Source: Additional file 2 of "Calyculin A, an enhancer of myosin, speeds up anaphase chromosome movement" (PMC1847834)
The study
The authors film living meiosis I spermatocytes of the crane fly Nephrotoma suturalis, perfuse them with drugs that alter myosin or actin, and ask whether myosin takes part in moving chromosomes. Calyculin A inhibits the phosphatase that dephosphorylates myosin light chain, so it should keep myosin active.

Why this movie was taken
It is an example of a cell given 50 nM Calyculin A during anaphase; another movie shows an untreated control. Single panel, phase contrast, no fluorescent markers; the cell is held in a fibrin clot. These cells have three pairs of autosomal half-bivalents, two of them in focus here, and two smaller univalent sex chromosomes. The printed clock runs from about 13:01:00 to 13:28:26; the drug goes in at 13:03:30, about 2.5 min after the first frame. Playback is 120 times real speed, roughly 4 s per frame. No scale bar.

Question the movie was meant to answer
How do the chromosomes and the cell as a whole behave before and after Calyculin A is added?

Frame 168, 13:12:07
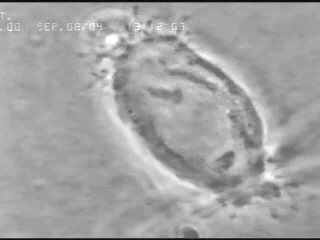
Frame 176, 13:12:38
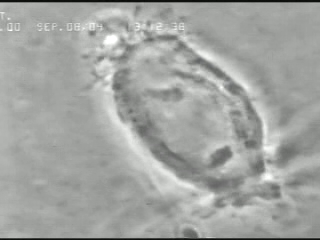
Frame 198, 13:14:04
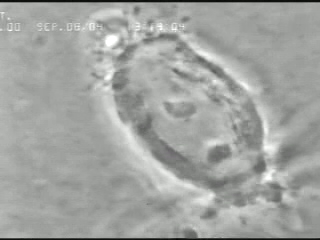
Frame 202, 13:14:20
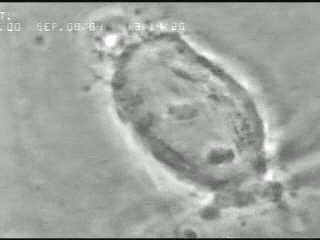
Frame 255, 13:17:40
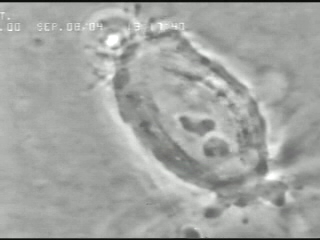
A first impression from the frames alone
After reaching opposite ends of the spindle, the half-bivalents return and the upper set crosses the original metaphase plate. Frames show the sets at opposite ends of the organelle-free zone by about frame 104 and a near-stop to about frame 125. The upper set then travels back past the place where the bivalents first sat, and the lower set shifts much less. The meeting point is displaced toward the lower pole. Passive relaxation to the equator would not carry the upper set beyond it, so a pull toward the partners, or a push from the upper half-spindle, is inferred. Tether-dependent backward movement is known for Calyculin A-treated crane-fly cells (PMC8218814). The overshoot and the inequality between sets are the less explained part. Focus changes limit precision, but the distance is too large for focus alone.

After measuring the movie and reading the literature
Returning chromosomes meet nearer one pole
In this one drug-treated crane-fly cell the separated chromosomes reach opposite ends and then come back together, one group travelling at least three times as far as the other and probably crossing the original midline, an uneven return that the source paper already describes in general terms.

What could not be tested comes first. There is one treated anaphase cell, in one focal plane, with no pole marker and no tether cut. Everything below is 1 of 1 cell.

In a normal crane-fly spermatocyte the half-bivalents go to the poles and stay. The untreated control, 1 of 1, shows steady separation with no return up to a refocus near frame 350, then a furrow. In the Calyculin A cell they come back. Does the return go unevenly, past the place where the bivalents first sat?

Unevenly, yes. Outward movement was symmetric, the midpoint staying within about 3 px until frame 104. Separation peaked at 120.6 px at frame 120. The upper set then travelled about 72 px and the lower 10-20 px, at least a threefold difference for any axis angle from 30 to 60 degrees. The midpoint moved 28-31 px toward the lower pole.

Past the plate, probably. The upper set ended 14-18 px beyond a fixed plate, or 8-12 px beyond one allowed to drift by 6 px as most static features did. One organelle band moved 13 px; if the plate moved that much, the overshoot is only 1-5 px. A hidden spindle shift or tilt may therefore contribute to the crossing, though it does not readily explain the inequality.

The explanation is probably ordinary. A tether's target is the partner, not the equator. The upper set did not stop at the plate and slowed once about 28 px from the other set, although its speed was irregular throughout. Elsewhere, cutting the interzone (8 of 8 treated cells), leading arms (9 of 9) or target telomeres (4 of 4) stopped the return, and chromosomes often then went back to their poles. That the lower pole held on more firmly here is inferred. A push from the upper half-spindle has no positive support.

The source paper already says this. The movie's legend reports the return; the Results say groups meet in the middle or closer to one pole; the Discussion says the movements need not be symmetric. Figure 3A appears, from its timing, to be this cell but plots only partner separation. Figure 5B shows a fixed treated cell with one merged mass between two poles. What is left as new is a plate-referenced distance in one cell.

Verdict: uneven return confirmed in 1 of 1 cell, crossing likely but drift-sensitive. The pull toward partners is supported by published cuts, untested here. "Less explained" is not supported: the paper reports and explains it.

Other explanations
1. Whole spindle or cell shifted toward the lower pole. For: static features drift 4-8 px and one organelle band 13 px; with 13 px the overshoot falls to 1-5 px. Against: the midpoint shift is 28-31 px, so measured drift explains at most about half. Poles are not visible. As the main cause of the asymmetry about 8%; as a contributor to the crossing, likely.
2. Spindle tilt or focus change. For: refocusing, and sets changing sharpness at frames 150-182. Against: tilt would shorten both distances, but the upper set moves at least three times as far, and cell width changes only 103 to 112 px. About 3%.
3. Push from the upper half-spindle, or cytoplasmic flow. For: upper zone texture moves with the upper set, though that patch contains chromosomes. Against: upper streaks beside the path move only about 3 px over frames 150-275, and published tether cuts stop the return. About 4%.
4. Tracking error. For: the lower set's peak is uncertain by up to 10 px. Against: segmentation at three thresholds agrees within about 2 px over most of frames 206-260, and the asymmetry grows, not shrinks, with the alternative lower peak.

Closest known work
PMC1847834 (opened, source) is nearest: same drug, cell type and movie; states an asymmetric return and joining nearer one pole. Left as new: only plate-referenced distances for one cell.
PMC8218814 (opened, selected passages): same cells and drug, 25 of 29 cells move backwards, fused masses led by arms, laser tests of tethers. Those passages do not score where partners meet relative to the plate.
PMC13340505 (opened, selected passages): titin as tether candidate; repeats the telomere-to-telomere return.
PMC7405647, PMC10435969 (not opened; abstracts in search): tethers set poleward speeds; structural evidence for tethers.
Kite and Forer 2020: not opened; known through PMC8218814 and PMC13340505.

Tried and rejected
Went against my first reading: (a) speed through the plate is not constant, 3.6-17.7 px/min across the return, so "unchanged speed" is dropped; (b) the 13 px drift of one organelle band nearly removes the overshoot; (c) the lower set's travel is 10 or 20 px depending on where its peak is taken.
Bead-centroid drift was noisy, so patch flow and phase correlation were used instead.
A single-line kymograph lost the upper set in the treated movie.
An edge search for the cell ends jumped between features along the axis and was discarded; transverse width from it was stable.
The late merger after frame 265 was viewed, not measured.
Tests that could not be run: 3D tracking, pole marking, tether cutting, and repetition in other treated cells.

